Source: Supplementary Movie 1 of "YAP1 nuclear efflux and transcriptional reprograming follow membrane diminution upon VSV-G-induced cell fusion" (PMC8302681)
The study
The authors use a viral fusogen, VSV-G, to make cultured cells fuse without tissue-specific signals, and ask whether fusion itself affects the state of the resulting cells. VSV-G at the cell surface is triggered by a brief (5-10 s) wash with an isotonic, low-pH Fusion Buffer, after which the cells go back into regular medium.

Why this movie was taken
It is part of the basic description of the fusion system. Two populations of human SUM-159 breast cancer cells were mixed: Donor cells, with VSV-G and the cytoplasmic marker mEmerald (cyan/blue), and Receiver cells, with VSV-G but no cytoplasmic marker. Hoechst labels nuclei (yellow), so an unlabelled cell shows only as its nucleus. Transfection efficiency was about 60%. Single-panel live confocal imaging after the wash; the printed clock runs from 0 to 60 min. The stated rate is 1 frame per minute for 1 h, but the file has 87 frames, so the exact interval is unsure; use the clock. Scale bar 16 µm.

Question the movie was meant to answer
After the Fusion Buffer wash, what happens to the cytoplasmic marker in Donor and Receiver cells, and on what timescale?

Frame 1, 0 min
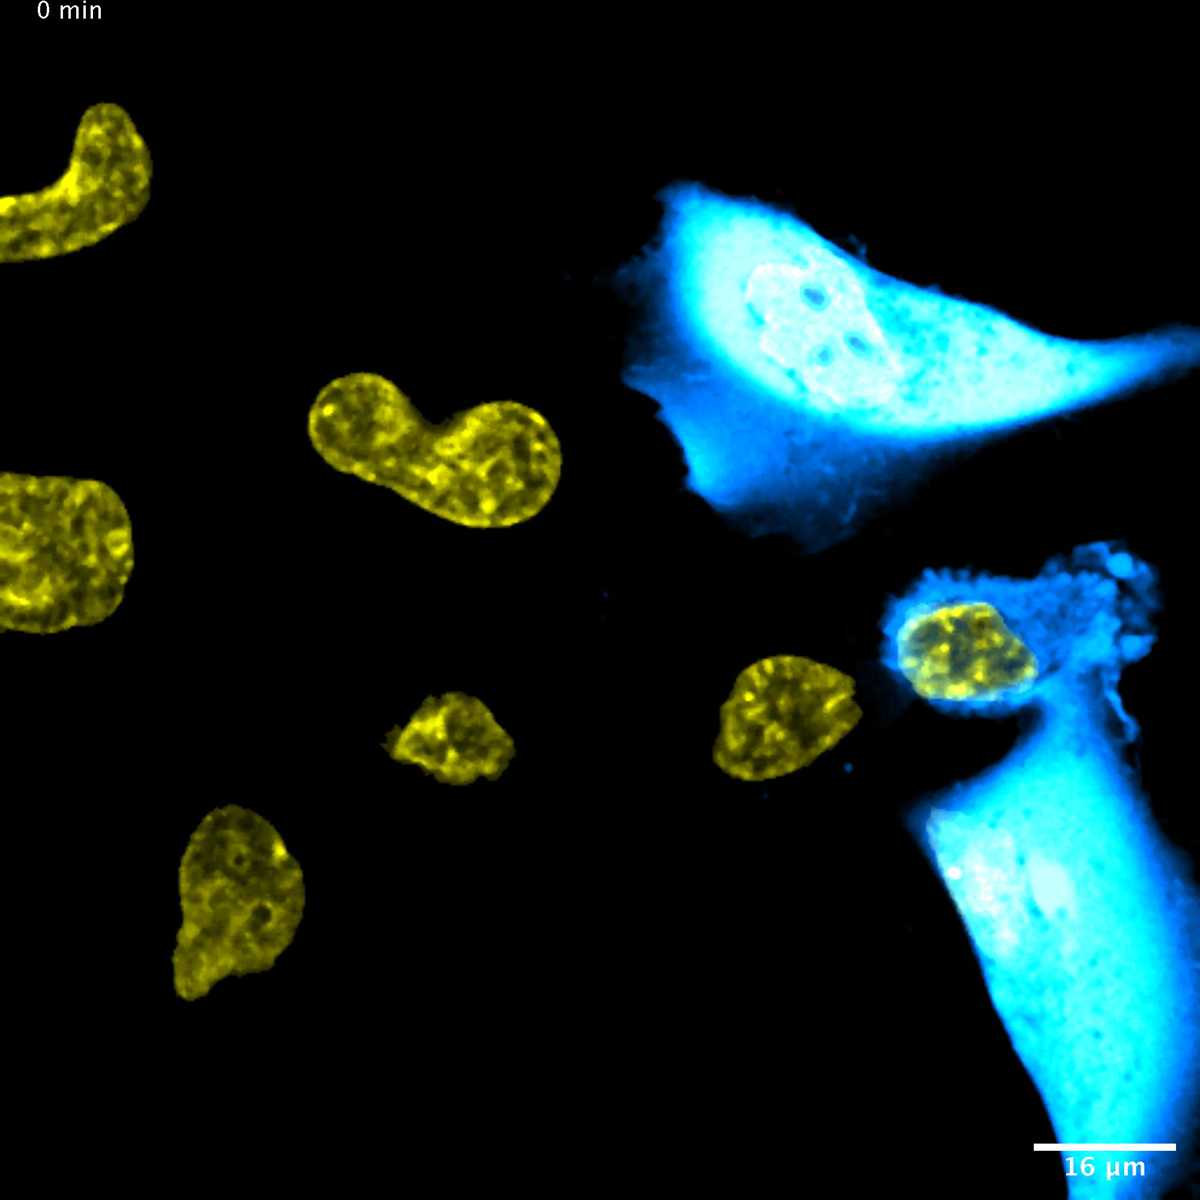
The cells are poised to fuse, and one or two junctions have probably already opened, although most of the cytoplasmic marker is still confined to its original owners. VSV-G, a viral glycoprotein trimer, is known from other work to refold at low pH, insert its fusion loops into a facing membrane and pull the two bilayers together until a pore opens. Once a pore links two cytoplasms, soluble mEmerald (about 27 kDa) should diffuse from Donor to Receiver, and being small enough to pass nuclear pores, it should reach nuclei too. Marker arrival therefore reports cytoplasmic continuity, and its timing reflects pore opening and widening.

Two strongly expressing Donors hold mEmerald throughout cytoplasm and nucleus; in the upper one, nucleoli exclude it. Five nuclei, one bilobed, have no detectable marker around them, and a sixth has only a faint wedge on one side. They probably belong to Receivers, although with about 60% transfection some could be Donor-population cells that failed to take up DNA. Their unseen cytoplasm may already touch the Donors.

A ruffled, blebby cell abutting the lower Donor has much dimmer mEmerald, and its nucleus holds only about a third as much as its cytoplasm. A weak Donor should have equilibrated its nucleus long ago, so this is more likely a Receiver already filling through an early pore. The faint wedge lies between it and the sixth nucleus and may be marker starting to move on.

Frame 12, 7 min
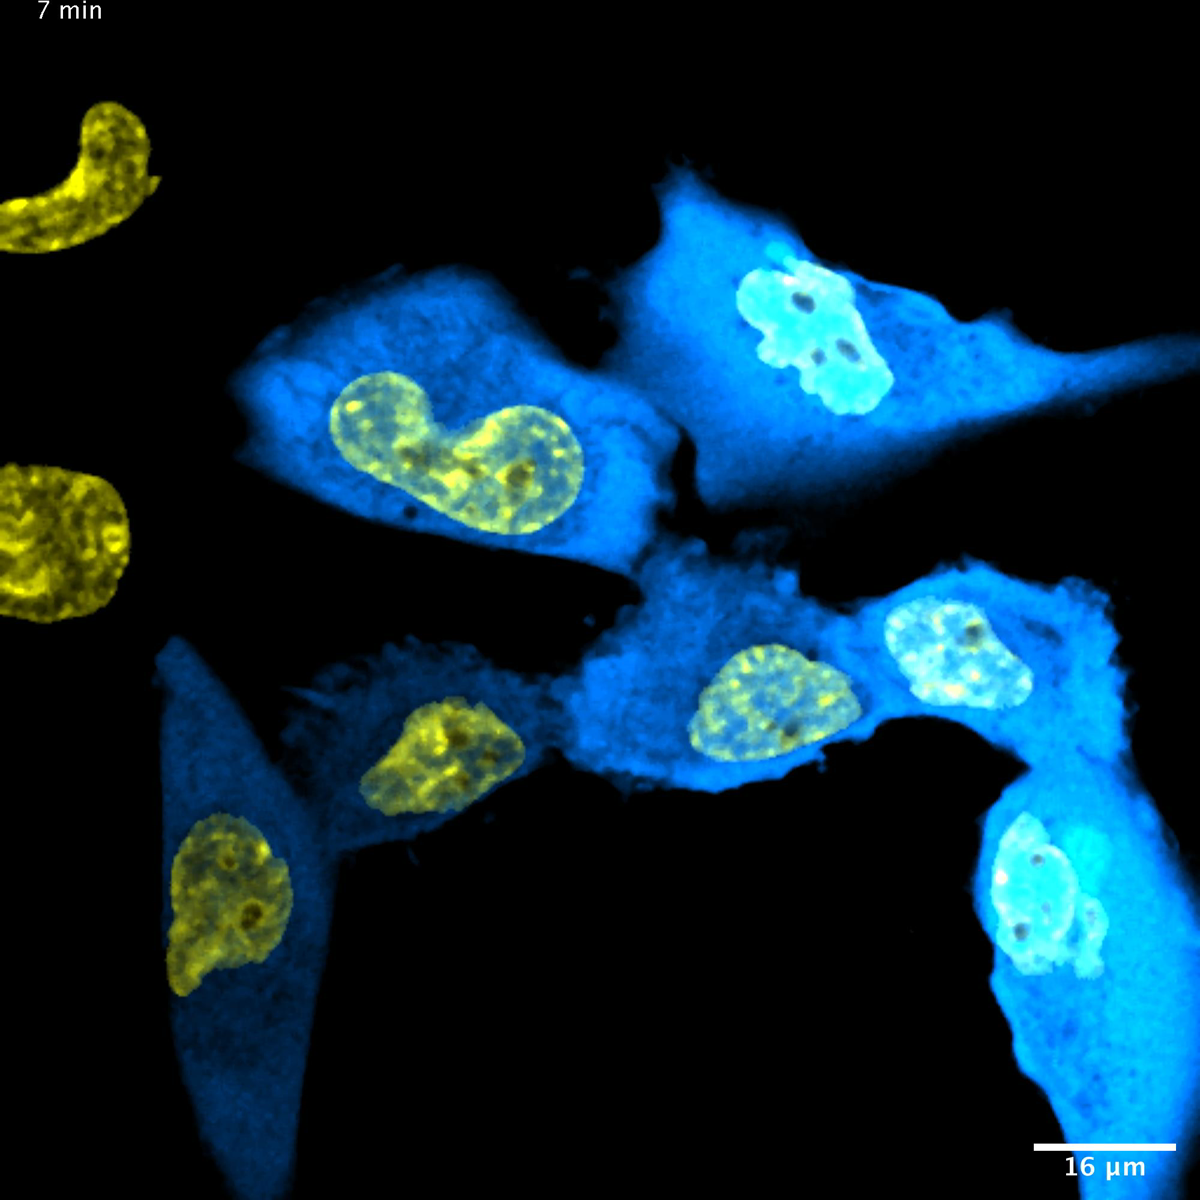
The cells fuse in sequence, and mEmerald passes down a chain of cytoplasms. The Receiver beside the blebby cell becomes visible within the first minute and reaches its plateau by about 4 min. At 2 min marker enters the next chain cell from the side touching this Receiver, and enters the bilobed cell from the side facing the upper Donor, where a thin strand spans the gap by 3 min. The spindle-shaped cell at the chain's end follows at about 4 min, first near its contact with the chain cell. Each front crosses its cell in a minute or two, but at 7 min the last two cells still have only about a third of the middle Receiver's signal, so narrow junctions, rather than diffusion within cells, probably limit the flow.

The Donors dim as Receivers brighten, as expected from dilution. Their nuclei stay slightly brighter than their cytoplasm, which argues against uniform bleaching; nuclear pores probably slow marker exit. Receiver nuclei show the converse lag: the bilobed one gains detectable marker about two minutes after its cytoplasm and reaches about 70% of its level by 7 min. The blebby cell's nucleus catches up by about 4–5 min, so it was probably a Receiver already fusing at 0 min. The two cells farthest from the Donors remain unlabelled.

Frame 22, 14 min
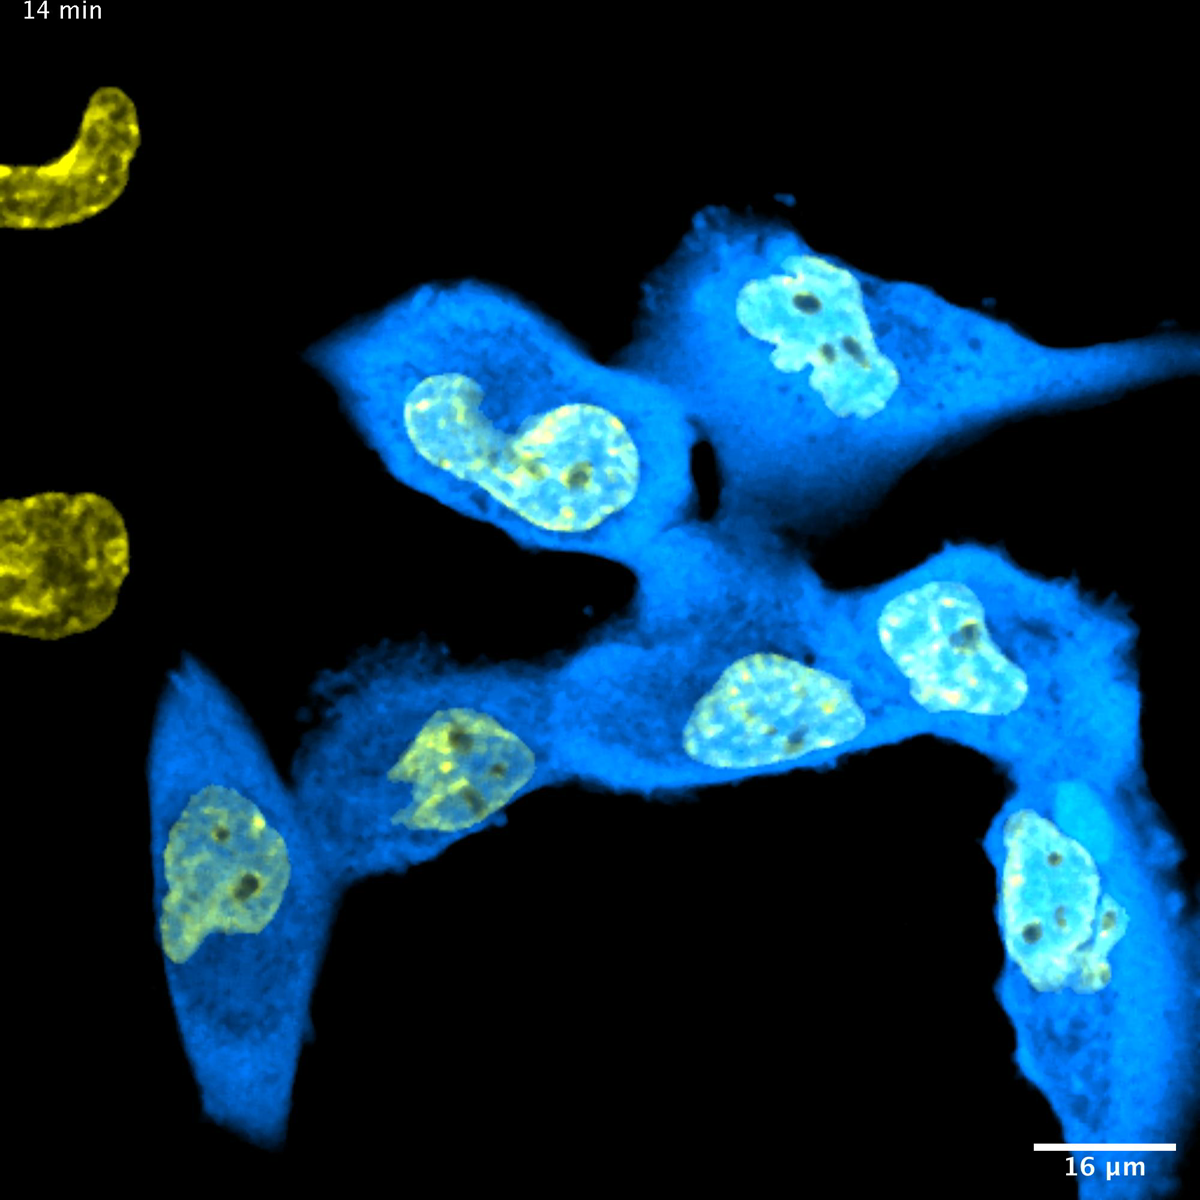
The syncytium moves from leaking through narrow junctions to merging outright. From about 12 min the bilobed cell's brighter cytoplasm bulges into the Receiver below it, and by 14 min no clear border separates them. This suggests that pores have widened enough for bulk cytoplasm to flow. The middle Receiver then joins the next cell in the chain more broadly, and that cell brightens most between 13 and 14 min.

mEmerald is now approaching a shared level: Donors keep dimming, and the bilobed, middle and blebby nuclei match or nearly match their own cytoplasm, while the two chain-end nuclei trail theirs slightly. The spindle cell stays at least as bright as the chain cell until about 13 min, although marker first appeared in it near their junction. The chain cell is spread thin and ruffled, so its thickness could explain this; a second source outside the view cannot be excluded.

The cells also draw together. The bilobed nucleus travels about 8 µm toward the junction as its cell's trailing edge retracts, and the spindle's tail withdraws, probably through actomyosin contraction and membrane tension. The two distant cells remain unlabelled.

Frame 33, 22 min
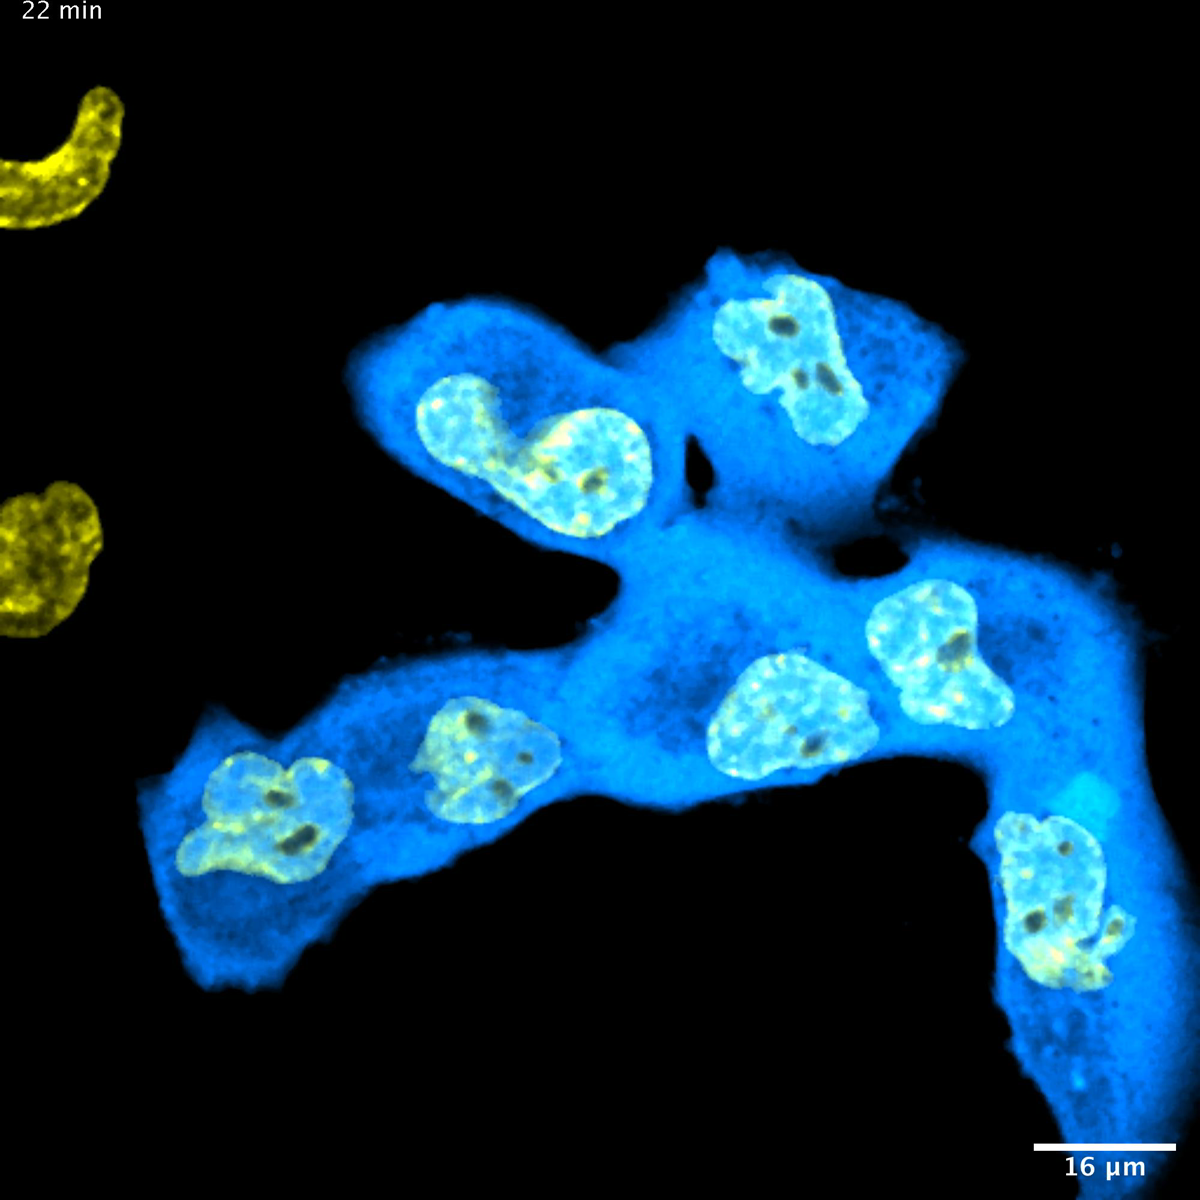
The fused cells now contract into one body of seven nuclei, and cytoplasmic mixing continues as their outlines merge. The upper Donor's long process thins until 18 min, then vanishes by 19 min, shortening by at least 20 µm in about a minute. That speed suggests an adhesion failing under tension, with elastic recoil and actomyosin contraction pulling the process in; the Donor's edge then smooths. The Donor also draws in against the cells below, closing off a small gap between them. As processes withdraw, the syncytium's projected area falls by about 8%.

At the chain's far end, the spindle cell shortens more gradually. Its lower tip retreats about 17 µm and its nucleus moves toward the chain, cutting the distance to its neighbour's nucleus from about 30 to 26 µm, and by 22 min no clear border separates the two cells, probably because their junction has widened. Both cytoplasms brighten. Their nuclei hold the least mEmerald of the seven but have nearly caught up with their own cytoplasm, so what remains is mainly the lower level at this end of the chain. The two distant cells remain unlabelled, so they show no sign of joining.

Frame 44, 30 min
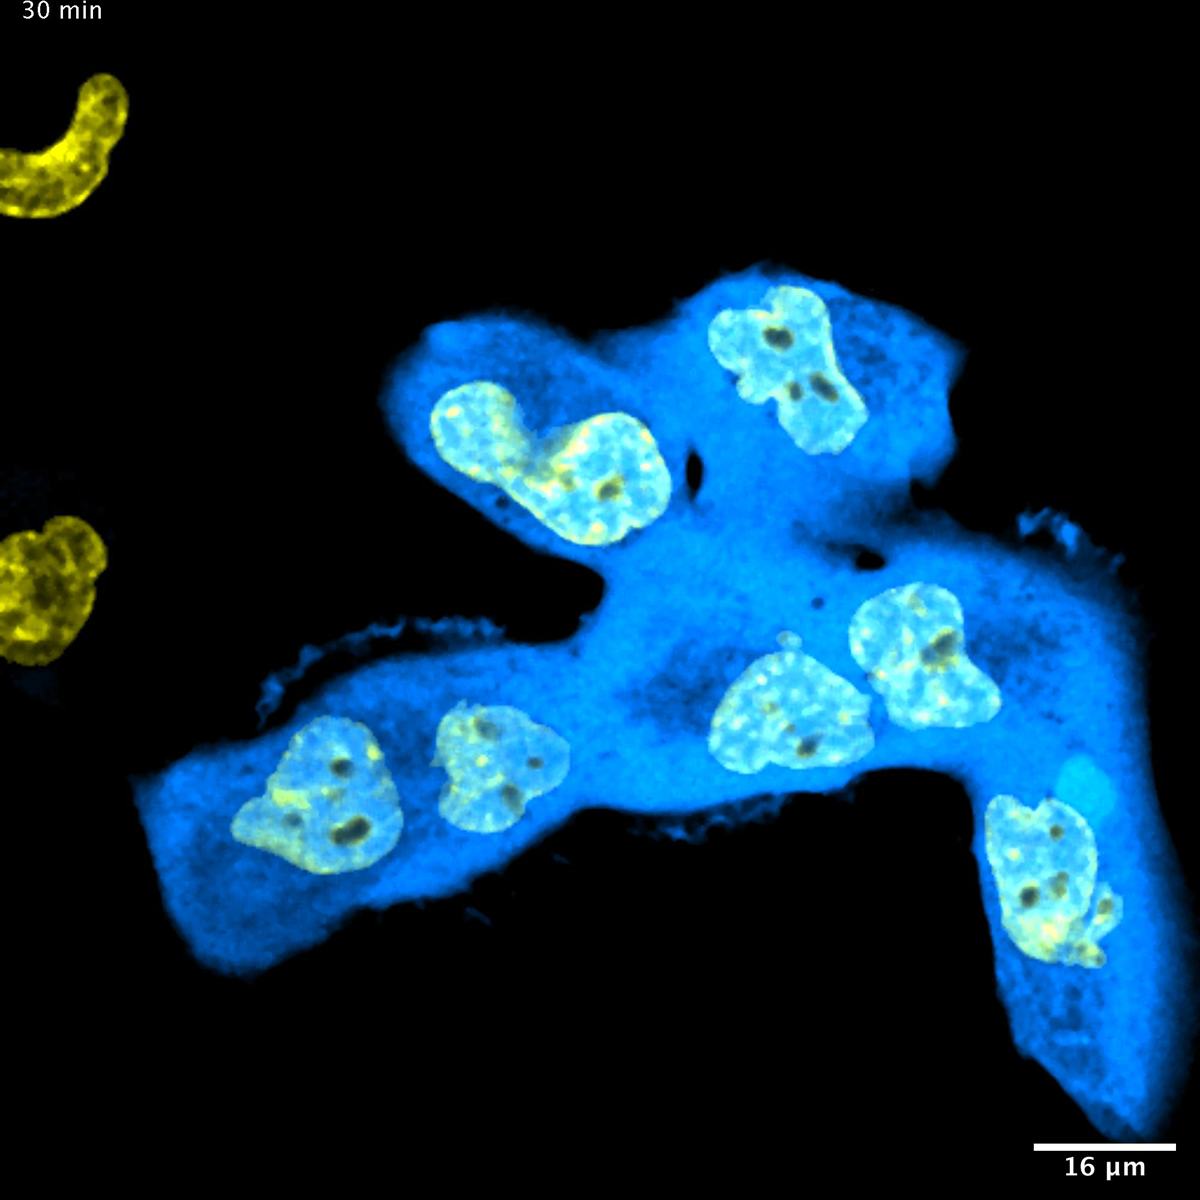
The syncytium now changes shape without shrinking: its tips and free edges retract while its flanks and clefts fill out, so its projected area holds steady. The bilobed cell's free edge retracts about 4 µm, the opposite arm's tail draws in, and both gaps near the upper Donor narrow, as expected if junctions keep widening under surface tension. Its edge also becomes active: from about 23–26 min thin ruffles appear along both flanks of the chain, and by 30 min another lies beside the opposite arm. They contain mEmerald but look detached, so they are probably actin-driven lamellipodial folds whose connecting sheets are too thin or out of the confocal plane.

Nuclei draw closer in the shared cytoplasm. The spindle's nucleus moves about 7 µm toward its neighbour and rounds up, and the middle and blebby cells' nuclei come within about 1 µm of each other, consistent with contraction or cytoskeletal pulling.

Mixing has largely finished: relative cytoplasmic levels have been steady since about 25 min, and the dimmer spindle end is probably thinner. The two chain nuclei now match their own cytoplasm; they look darker mainly because Hoechst is weaker there. The two distant cells remain essentially unlabelled, although a barely detectable haze around the lower one, from about 27–29 min, may be early marker entry.

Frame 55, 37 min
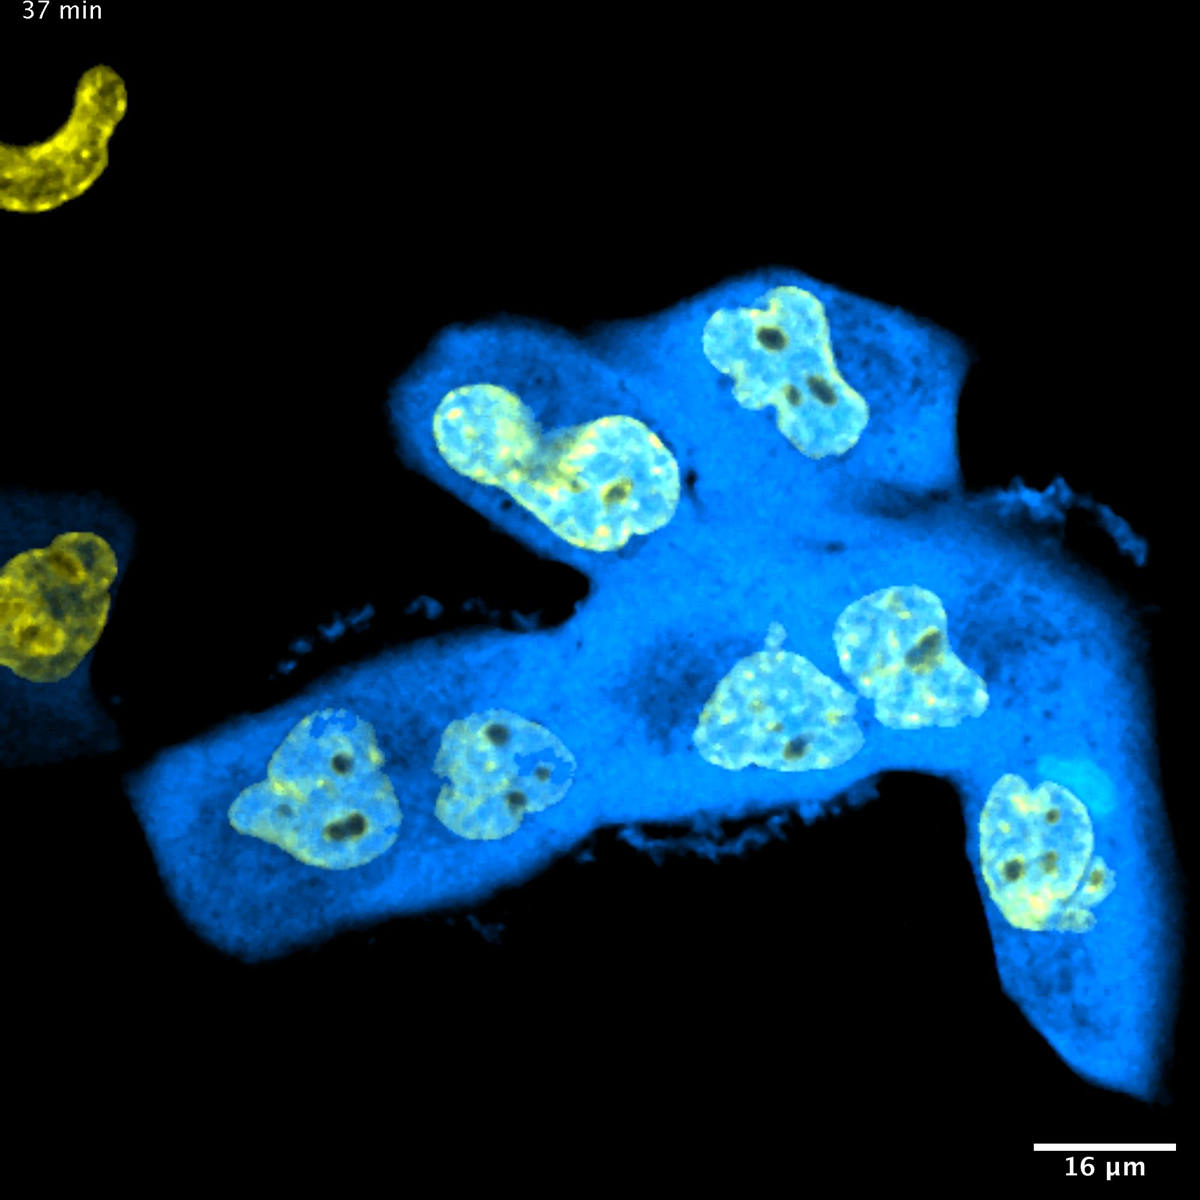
The lower distant cell is now receiving mEmerald, so the faint haze at 30 min was genuine early entry and this cell is joining late. Its cytoplasm brightens gradually, revealing its outline, while its nucleus still lags, as in earlier Receivers. Marker shows first above and just below the nucleus, and the thin margin facing the spindle cell's end fills last, with a dark gap between the two. The entry site is therefore not visible: a thin connection outside the confocal plane or a fused neighbour outside the view could supply it. VSV-G is known to return to its pre-fusion form above pH 7 (PMC3280520), so a new triggering event so long after the wash is unlikely. The lateness might instead reflect a stalled hemifusion intermediate, a slowly widening pore, or relay through another cell. The upper distant cell stays unlabelled.

Within the main syncytium, junctions continue to consolidate. The gap between the upper Donor and the blebby cell collapses to a faint slit by about 33 min, and the one beside the bilobed nucleus shrinks sharply by 37 min, consistent with merging membranes and surface tension. The opposite arm's tip retracts about 4 µm, while ruffles persist along the flanks. The sharp-edged Hoechst-free patches in the chain nuclei are probably display artefacts, not chromatin loss.

